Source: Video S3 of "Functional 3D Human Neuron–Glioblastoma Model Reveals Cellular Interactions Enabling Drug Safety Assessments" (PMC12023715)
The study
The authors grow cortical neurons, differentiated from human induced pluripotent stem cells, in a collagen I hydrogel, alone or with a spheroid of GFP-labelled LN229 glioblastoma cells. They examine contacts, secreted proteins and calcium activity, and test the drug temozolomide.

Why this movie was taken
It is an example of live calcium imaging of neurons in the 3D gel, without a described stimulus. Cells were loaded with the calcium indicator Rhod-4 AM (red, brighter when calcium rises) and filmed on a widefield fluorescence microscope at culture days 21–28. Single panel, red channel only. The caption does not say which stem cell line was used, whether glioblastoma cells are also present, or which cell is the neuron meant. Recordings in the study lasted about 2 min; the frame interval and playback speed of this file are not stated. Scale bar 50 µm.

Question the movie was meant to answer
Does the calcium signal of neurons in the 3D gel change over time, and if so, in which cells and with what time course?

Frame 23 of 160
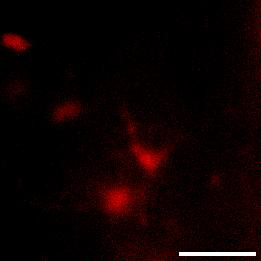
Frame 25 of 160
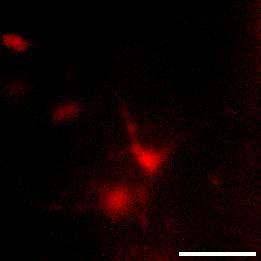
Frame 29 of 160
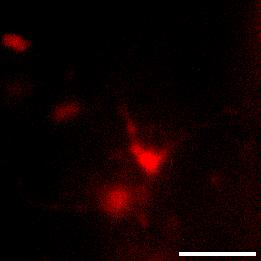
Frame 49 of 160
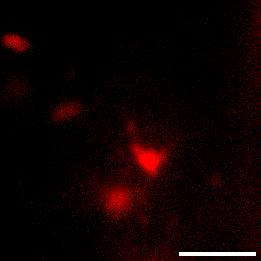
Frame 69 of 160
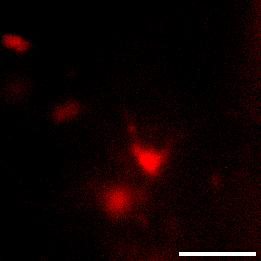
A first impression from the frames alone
The calcium plateau is made of cell-wide pulses. Seen, from the frame-by-frame readings in the notes: parts on different sides of one cell re-brighten together near frames 34-35, 42-44, 54-55 and 64-66, while the rounded and elongated cells do not. The contact sheets are too sparse to show every pulse but agree with a long, uneven plateau. Known: repeated spike bursts or cyclic ER release can each give calcium oscillations on a raised baseline. Inference: one drive reaches the whole cell, and a readout that counts events would score this as one when it may be four or five. The background does not describe such substructure.

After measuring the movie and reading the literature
Long calcium rise carries four whole-cell pulses
In the one cell that brightened strongly, a long calcium rise carries four small pulses shared by its body and extensions but absent from three other cells, and the smoothing described in the paper might merge them into one event.

Cause and cell identity are untested: the movie has no drug, voltage trace or cell marker, and only one cell shows the event.

In that cell the soma edge brightens about fourfold and stays bright for some 45 frames. The plateau is not flat. Four pulses, near frames 35, 43, 54 and 65, appear in 5 of 5 measured regions: three soma edges, the long process and the lower strand. Each stands above its flanking troughs, and the regions follow one another closely under two ways of removing the slow trend. A peak near frame 28 is a separate pulse only in the process, so four cell-wide pulses are supported, not five.

Three other cells do not follow the pulses. A lamp flicker of that size would have been visible in the two brighter ones, which also do not shift or blur with the pulses. Two measurements cut the other way. The rounded neighbour carries faint pulses, no longer significant after glare subtraction with polynomial detrending, though they were with another filter; and the lower cell-free background follows weakly. Scattered light and the overlapping strand probably explain both. Local subtraction leaves the process and strand pulses in place.

The pulses are nearly simultaneous, but process and strand lead the soma edge by a quarter to half a frame under five filters. Thin processes fill and empty faster than a large soma, so this does not show where a pulse starts. The best reading is repeated excitation of one cell faster than calcium is cleared; electrical bursting and cyclic store release both remain open.

The counting claim is conditional. The paper uses a 10-point average and a 0.07 prominence threshold. On the movie frames this gives one event in all three whole-soma regions, while unsmoothed soma edges give five, counting the shoulder near frame 29. Locally subtracted process and strand traces still give two, and doubled sampling keeps three or four in the soma edges. The raw interval is not stated.

In the glioblastoma movie 0 of 28 regions had three or more peaks, although adding this pulse train made 17 of 28 do so. That is another cell type, hence no repeat test. The source paper does not discuss such pulses, but Fig 4a plots traces with secondary bumps. The nearest opened paper, PMC3893197, already describes slow transients and bursts in single putative neurons. What remains is a well-measured single case in a human 3D culture. Raw data from more neurons, then tetrodotoxin and store depletion, would settle it.

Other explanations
Cyclic store release: about 28% overall. For: slow, store-dependent, TTX-resistant transients up to about 200 s in putative neurons and astrocytes (PMC3893197). Against: near-simultaneity with processes leading, weak at this rate. Needs TTX and store depletion; not runnable here.
Astrocyte-like or GB cell: about 20%. For: no marker; some cells are S100beta-positive. Against: caption says neuron; long tapering processes; 0 of 28 GB ROIs show such trains.
Synaptic or network drive: not testable; 0 of 3 cleanly separated neighbours pulse.
Illumination, focus, motion or compression: about 3%. Against: three uncorrelated cells, missing flicker, steady position of isolated cells.
Soma glare as source of process and strand pulses: about 5%. For: faint pulses in cell-free background and rounded cell. Against: local subtraction keeps them, they lead the soma and have another envelope.
Two overlapping cells: about 5%; strand coherence 0.79-0.82 argues for one cell or tight coupling.

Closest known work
Nearest opened: PMC3893197 (passages). Slow transients up to about 200 s in putative striatal neurons and astrocytes, including one cell with bursts of transients and long transients; all above-threshold rises were counted together because sampling was every 2 s. Left as new here: human 3D culture, soma-process comparison, and the conditional note on 10-point smoothing.
PMC13317608 (opened): human iPSC cortical neurons, bursts of 2.5 s every 15.8 s, blocked by TTX and store depletion; culture-wide and discrete, not a plateau in one cell.
PMC11452489 (passages): spontaneous transients from spikes on plateaus, reaching dendrites; sub-second plateaus.
PMC9795003 (passages): evoked dendritic calcium leads soma in cultured hippocampal neurons.
PMC5644055 and PMC13744280: abstracts only; software for calcium peaks, the second naming multicomponent transients.

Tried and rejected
A fifth cell-wide pulse near frame 28: process only. Rounded cell as a clean negative: weak pulses raw, not significant after glare subtraction with polynomial detrending. Cell-free background as fully silent: not so, the lower background follows weakly. My first report said 7 of 28 Video S2 ROIs had two peaks; the count is 9. Flicker, focus, motion, repeated frames, varying block contrast. Core as measuring site: clipped. Fig S5 image: not viewable. Searches found related, not identical, results.

